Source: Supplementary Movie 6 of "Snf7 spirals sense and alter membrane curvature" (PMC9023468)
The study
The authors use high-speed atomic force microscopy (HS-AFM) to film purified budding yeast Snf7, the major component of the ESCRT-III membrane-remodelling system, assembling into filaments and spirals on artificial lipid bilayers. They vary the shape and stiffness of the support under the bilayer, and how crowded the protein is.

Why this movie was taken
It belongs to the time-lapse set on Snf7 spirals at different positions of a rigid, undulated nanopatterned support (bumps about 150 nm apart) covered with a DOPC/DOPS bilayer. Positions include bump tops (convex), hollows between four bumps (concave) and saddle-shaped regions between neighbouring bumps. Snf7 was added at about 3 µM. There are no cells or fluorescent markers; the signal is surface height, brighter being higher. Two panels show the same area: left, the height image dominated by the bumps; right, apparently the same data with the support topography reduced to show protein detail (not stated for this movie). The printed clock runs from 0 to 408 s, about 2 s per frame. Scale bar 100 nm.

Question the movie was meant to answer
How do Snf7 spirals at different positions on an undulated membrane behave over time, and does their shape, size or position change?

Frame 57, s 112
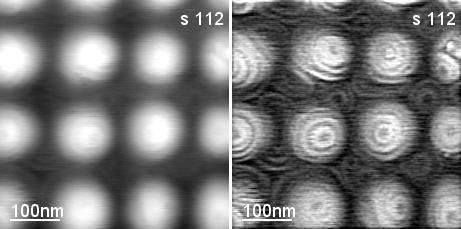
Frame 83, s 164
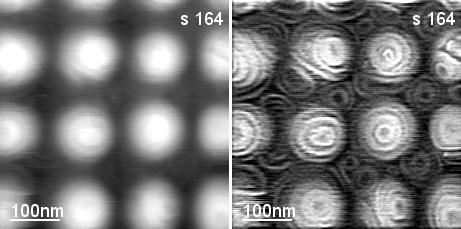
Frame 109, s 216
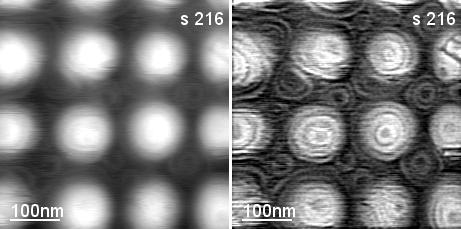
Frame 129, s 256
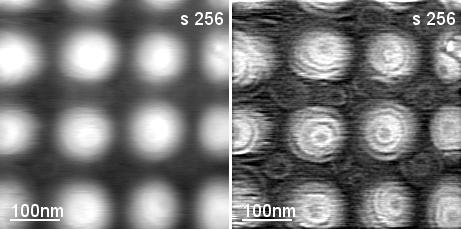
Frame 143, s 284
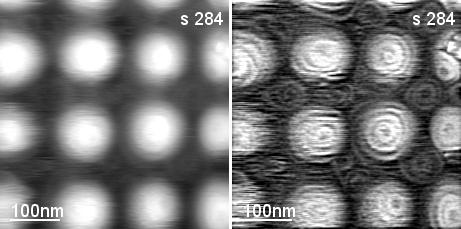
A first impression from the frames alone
An elongated saddle spiral is lastingly replaced by a compact hollow spiral. Seen: a narrow loop about 150 nm long spans the saddle from 20 to 164 s. Its far arc fades from about 188 s, and by 212-216 s nested rings about 45 nm across sit at the lower end. A broader ring is still in that hollow near 400 s and no lasting loop returns. Inference: filament lying along a saddle may be strained and retract or re-coil where curvature is the same in all directions. If so, spiral position could be selected after assembly by sliding, without nucleotide or Vps4. Breakdown and replacement is not excluded, because the intermediate steps are streaky.

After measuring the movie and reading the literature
Saddle-shaped Snf7 spiral shrinks into one hollow
In one event that the authors already publish, a long Snf7 loop lying across a saddle between two bumps was lost and a small round spiral appeared in the hollow at its lower end; the spiral in the upper hollow may be an existing neighbour that moved in.

Three tests that would settle the cause cannot be run on this movie: varying tip force, washing out free Snf7, and tracing filament length. The only length measure I could try failed its own control. What follows is therefore a description of one event, already published, with an inferred cause.

Snf7 filaments coil into spirals. On this bumpy membrane they sit on bumps, in hollows, or across saddles, where the surface curves up one way and down the other. The reader saw a saddle spiral replaced by a compact hollow ring. That is correct. A dumbbell about 140 nm long is nearly unchanged until about 185 s. Its upper end then loses its pattern (0.76 to 0.26 between 180 and 190 s), and a ring of 45-50 nm is established in the lower hollow by about 250 s. Drift and repeated frames are excluded, and severe streaking starts later.

How general is it? A second elongated spiral lies in another saddle of the same movie. Its right end fades between about 120 and 180 s and the rest after 244 s, but no compact ring clearly follows. So 2 of 2 saddle loops lose their shape and 1 of 2 is replaced by a hollow ring. Of 10 other bump and hollow regions, most keep much of their pattern, but several change and one hollow group falls to 0.28. Saddle instability is thus favoured, not proven, and scanning or crowding may contribute.

The paper reports the event. Figure 4i,j outlines this very loop, and the text says saddle spirals remodel into smaller spirals in hollows, because a torsionally stiff filament resists curvature of changing sign. Figure 3 supports this with static positions. The reader's wish to read this as sliding after assembly is not established: breakdown and regrowth fit as well.

One detail remains. The figure marks two products, one in each hollow. A teardrop spiral already lies beside the upper hollow at the start and is visible in Fig 4i. At 224-242 s it is still separate from a small loop remnant and from the lower ring. By 250 s a rounder spiral occupies the upper hollow and both teardrop and remnant are gone. The simplest reading is that the neighbour moved in, but matching fails at this step (0.50, controls 0.97 and 0.90), so I put it at even odds; it may have fused with the remnant.

No repeat was found in 3 other movies, two of which could not show it. I opened one related paper, PMC7260177, which follows no saddle spiral in time. Interest is low.

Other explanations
1) Breakdown and regrowth from free Snf7 rather than sliding of the same filament: about 40%; a route, compatible with curvature as cause. For: upper end lost within about 10 s, streaky intermediates. Against: lower arcs persist to about 215 s. Automatic length tracing cannot decide: counts in the loop region hardly changed (118 px at 180 s, 121 at 220 s) and the control swung from 50 to 8.
2) Scanning disturbance of weakly held spirals: about 25%. For: streaks worsen through the movie and several non-saddle regions also change. Against: the change precedes severe streaking.
3) Crowding or push from neighbours: about 30%, may act together with curvature. For: the teardrop's match to its early pattern falls from 0.82 to 0.68 and 0.55 at 180-200 s, as the loop's upper end goes; order cannot be resolved.
4) Drift, splice or display artefact: under 3%.
5) One loop supplies both hollow spirals, as the figure legend reads: about 30%, with full or partial fusion into the upper spiral included; at the jump identity is not resolved.

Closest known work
PMC9023468 (source, opened): the same event, movie and curvature explanation. What is left as new is only the possible earlier existence of the cyan spiral as a neighbour. PMC7260177 (opened, passages): human CHMP4B spirals on flat bilayers, preference for flat or positive mean curvature, and mixed ESCRT-III at tube necks; same geometry question, no saddle spiral followed in time. PMC6345803 (not opened, search listing only): septins on micrometre-scale wavy supports, a different protein.

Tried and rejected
Automatic ridge length as a test of filament conservation: fails on its control. Frame-step matching to prove that the upper spiral is the teardrop: failed at 242-248 s. Drift, repeated frames: rejected. Saying that everything outside the saddle is stable: withdrawn after measuring 10 further regions. Search for a repeat in Movie 2: none clear.

